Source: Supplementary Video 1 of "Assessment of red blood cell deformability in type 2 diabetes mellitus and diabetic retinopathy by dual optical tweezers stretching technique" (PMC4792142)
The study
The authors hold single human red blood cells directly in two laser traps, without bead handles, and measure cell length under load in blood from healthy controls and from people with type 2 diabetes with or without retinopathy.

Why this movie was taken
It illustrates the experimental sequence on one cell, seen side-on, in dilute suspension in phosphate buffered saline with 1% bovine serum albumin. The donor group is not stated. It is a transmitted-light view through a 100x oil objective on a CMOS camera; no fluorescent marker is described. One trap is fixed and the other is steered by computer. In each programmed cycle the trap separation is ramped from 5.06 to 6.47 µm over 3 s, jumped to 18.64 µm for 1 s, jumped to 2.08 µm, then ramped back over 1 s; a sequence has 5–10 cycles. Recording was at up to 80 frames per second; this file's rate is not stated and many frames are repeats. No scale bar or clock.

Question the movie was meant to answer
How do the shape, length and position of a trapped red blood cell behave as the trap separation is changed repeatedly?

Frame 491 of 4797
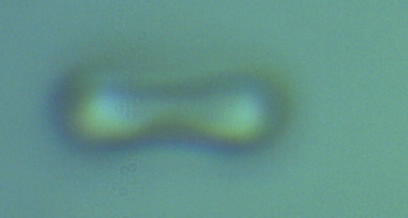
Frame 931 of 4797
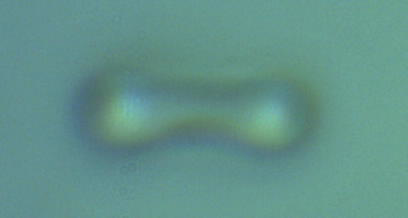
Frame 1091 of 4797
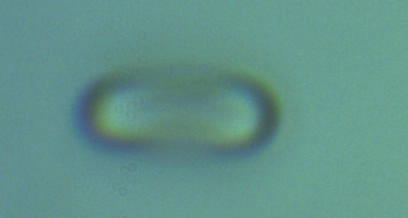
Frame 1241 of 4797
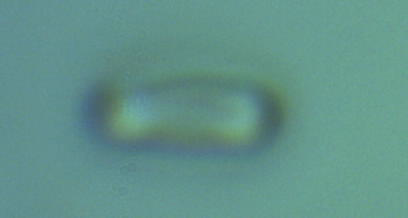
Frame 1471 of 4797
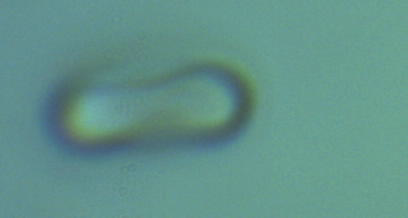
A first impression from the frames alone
The cell appears to lengthen faster than the traps separate, suggesting a snap or unfolding rather than a simple stretch. In the frames, length hardly changes through most of the two-trap period. It then rises by most of 19–21% in about the last 110 frames and slows just before release. The programmed ramp adds only 1.41 µm over 3 s. If the single-trap phase of about 75 frames is the nominal 1 s, those frames cover about half the ramp, or roughly 0.7 µm of separation. If the resting cell is a typical 7–8 µm long (assumed, as there is no scale bar), a gain of about a fifth is 1.4–1.6 µm. Between phases like frame 822 and frame 1369, apparent length would grow at very roughly twice the trap speed. A passive elastic body gripped at two fixed points should not do this. Inference: a stored configuration is released, such as a disc tilted along the beam swinging flat, rims re-seating outward in the traps, or a partly folded cell opening. If so, a length–separation slope taken from side-on images would include reorientation as well as membrane shear, which matters for a deformability comparison between patients.

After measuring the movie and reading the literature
Trapped red cell drifts, defocuses, then lengthens quickly
In all ten pulls of the one red blood cell filmed, the cell first drifted with little lengthening, and then its two ends moved apart two to three times faster than the laser traps were programmed to separate, so its measured stretch may include re-seating in the traps as well as elasticity.

What is missing comes first: with one cell, one viewing axis, no scale bar, no trap log and no rigid-cell control, the cause cannot be tested here. What can be tested is whether the lengthening outruns the programmed traps, and in 10 of 10 cycles of this cell it does.

I measured length with three edge definitions in every available frame (one in eight) and aligned the cycles on release. Motion starts 225 frames before release, matching the stated 3 s ramp, after a hold of about 1 s that the Methods omit. In the first third of the ramp at most 7% of the gain appears; the cell mainly drifts right. Then, in every cycle, the left end at the fixed trap turns back, passing its resting position, while the right end accelerates. Length rises at 0.43-0.57 px per frame, 2.4-3.4 times nominal trap speed for an assumed 7.8-8.4 µm cell; only an impossible 3.4 µm cell would remove the excess. The crossing recurs within 8.5 frames, near 5.9 µm nominal separation.

Focus changes in step: rim contrast falls before the length crossing, and end sharpness is lowest during the fastest lengthening. Blurred rest frames reproduce about a quarter of the gain at most and none of the rim-separation gain, though Gaussian blur is not real defocus.

The observation stands; the interpretation stands in part. 'Snap' overstates a rise of 1 to 1.5 s, and a rigid disc swinging flat is unlikely because the cell stays edge-on. Rims re-seating outward with some axial motion and real elongation fit best. Models of this trap pair give weak axial confinement. Against this, the left/right sharpness ratio hardly changes, so tilt rests mainly on appearance, and lengthening stays at or above trap speed to the end. Nonlinear elastic opening and an unlogged ramp error remain possible.

The paper analyses end points only. Its Figure 2c cell gains about a third of trap travel, so this behaviour cannot be called general. Figures 4 and 8 contain an undiscussed diabetic cluster with gains near the whole travel, where this cell would fall (identity inferred). The nearest opened paper models this trap geometry with a rigid cell, and a bead-free study calls the cell's reconfiguration during trap motion unclear. Reconfiguration in traps is well known; what is left is this time course, in one cell. If it proved common, an end-point index would mix re-seating with stiffness, but that is untested.

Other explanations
1. Nonlinear elastic opening of a cell pre-shortened along x, with little re-seating (about 25%). For: the waist narrows about 94 to 74 px and the rise is gradual. Against: it does not by itself explain loss of focus first. Needs a second axis; not run. 
2. The real ramp accelerates late or exceeds 1.41 µm (about 10%). For: no trap log; total gain slightly exceeds programmed travel at the assumed scale, and the final slopes are 1.1-1.6 times trap speed. Against: start and duration fit a 3 s ramp, and a faster pull should drag the left end right, not left. (The match of final right-end speed to trap speed at 0.0345 µm/px is not used: that scale is itself only an assumption.) 
3. Apparent length from focus or axial shift (about 10%). For: focus changes in step with length. Against: blur accounts for about a quarter at most and no rim-separation gain; real defocus could do more, since it can shift rims. 
4. Rigid disc tilted along the beam swinging flat, no elongation (under 5%). Against: in-plane angle stays about 85-87 degrees during the ramp, the cell stays edge-on, and tilting a circular disc in its own plane does not alter its projected length. 
5. Repeated frames, drift or scale: not the cause. Sampled frames differ from one another, rest length is stable, and no plausible scale removes the effect.

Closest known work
Nearest: PMC9867239 (opened in part), a ray-optics model of this two-trap set-up at 5.06 µm. Same edge-on trapping, weak axial confinement, no torque about the disc normal; but a rigid cell and no separation ramp in the parts read. 
PMC9029388 (passages): bead-free dual-trap stretching from 5 µm at 0.5 µm/s until escape, index about 0.33; says it is 'unclear how and when the cell configures itself when the trap is moved'. No length-separation threshold in the passages read. Large stretch is therefore ordinary. 
PMC10368044 (passages): simulated tilt control with a third beam, rigid cell. 
PMC13671685 (passages): single-beam rim trapping, weak axial localisation. 
PMC7998599 (passages): buckling and folding in a single trap in 0.5-1 s. 
PMC13406642 (review, parts): direct two-trap methods; mentions cell flipping. 
Left as new: only the time course in this one cell (drift, left-end reversal, then lengthening faster than the nominal trap speed). Rancourt-Grenier 2010 was cited there but could not be read.

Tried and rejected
Results against or unhelpful to the reading: left/right sharpness ratio barely changes during the ramp (0.77-0.90); threshold timing does not track the previous ramp-back (rho 0.11, p 0.78, n = 9), limited by 8-frame sampling, and subtracting it does not tighten the spread (SD 10.4 vs 8.5 frames); the outline already creeps up during the hold (0.039 px/frame) while rim separation falls (-0.042), so neither is a pure length; final-phase slopes stay at 1.1-1.6 times trap speed. 
Rejected: scale from the recapture ramp or single-trap shift (0.05-0.1 µm/px, too long a cell if centred on the traps); scale from Fig. 2 (different image). Bright-lobe separation shows the same rise but depends on focus. Post-release decay is not a stable single exponential, so no relaxation time is claimed. Left-lobe heights were too noisy.

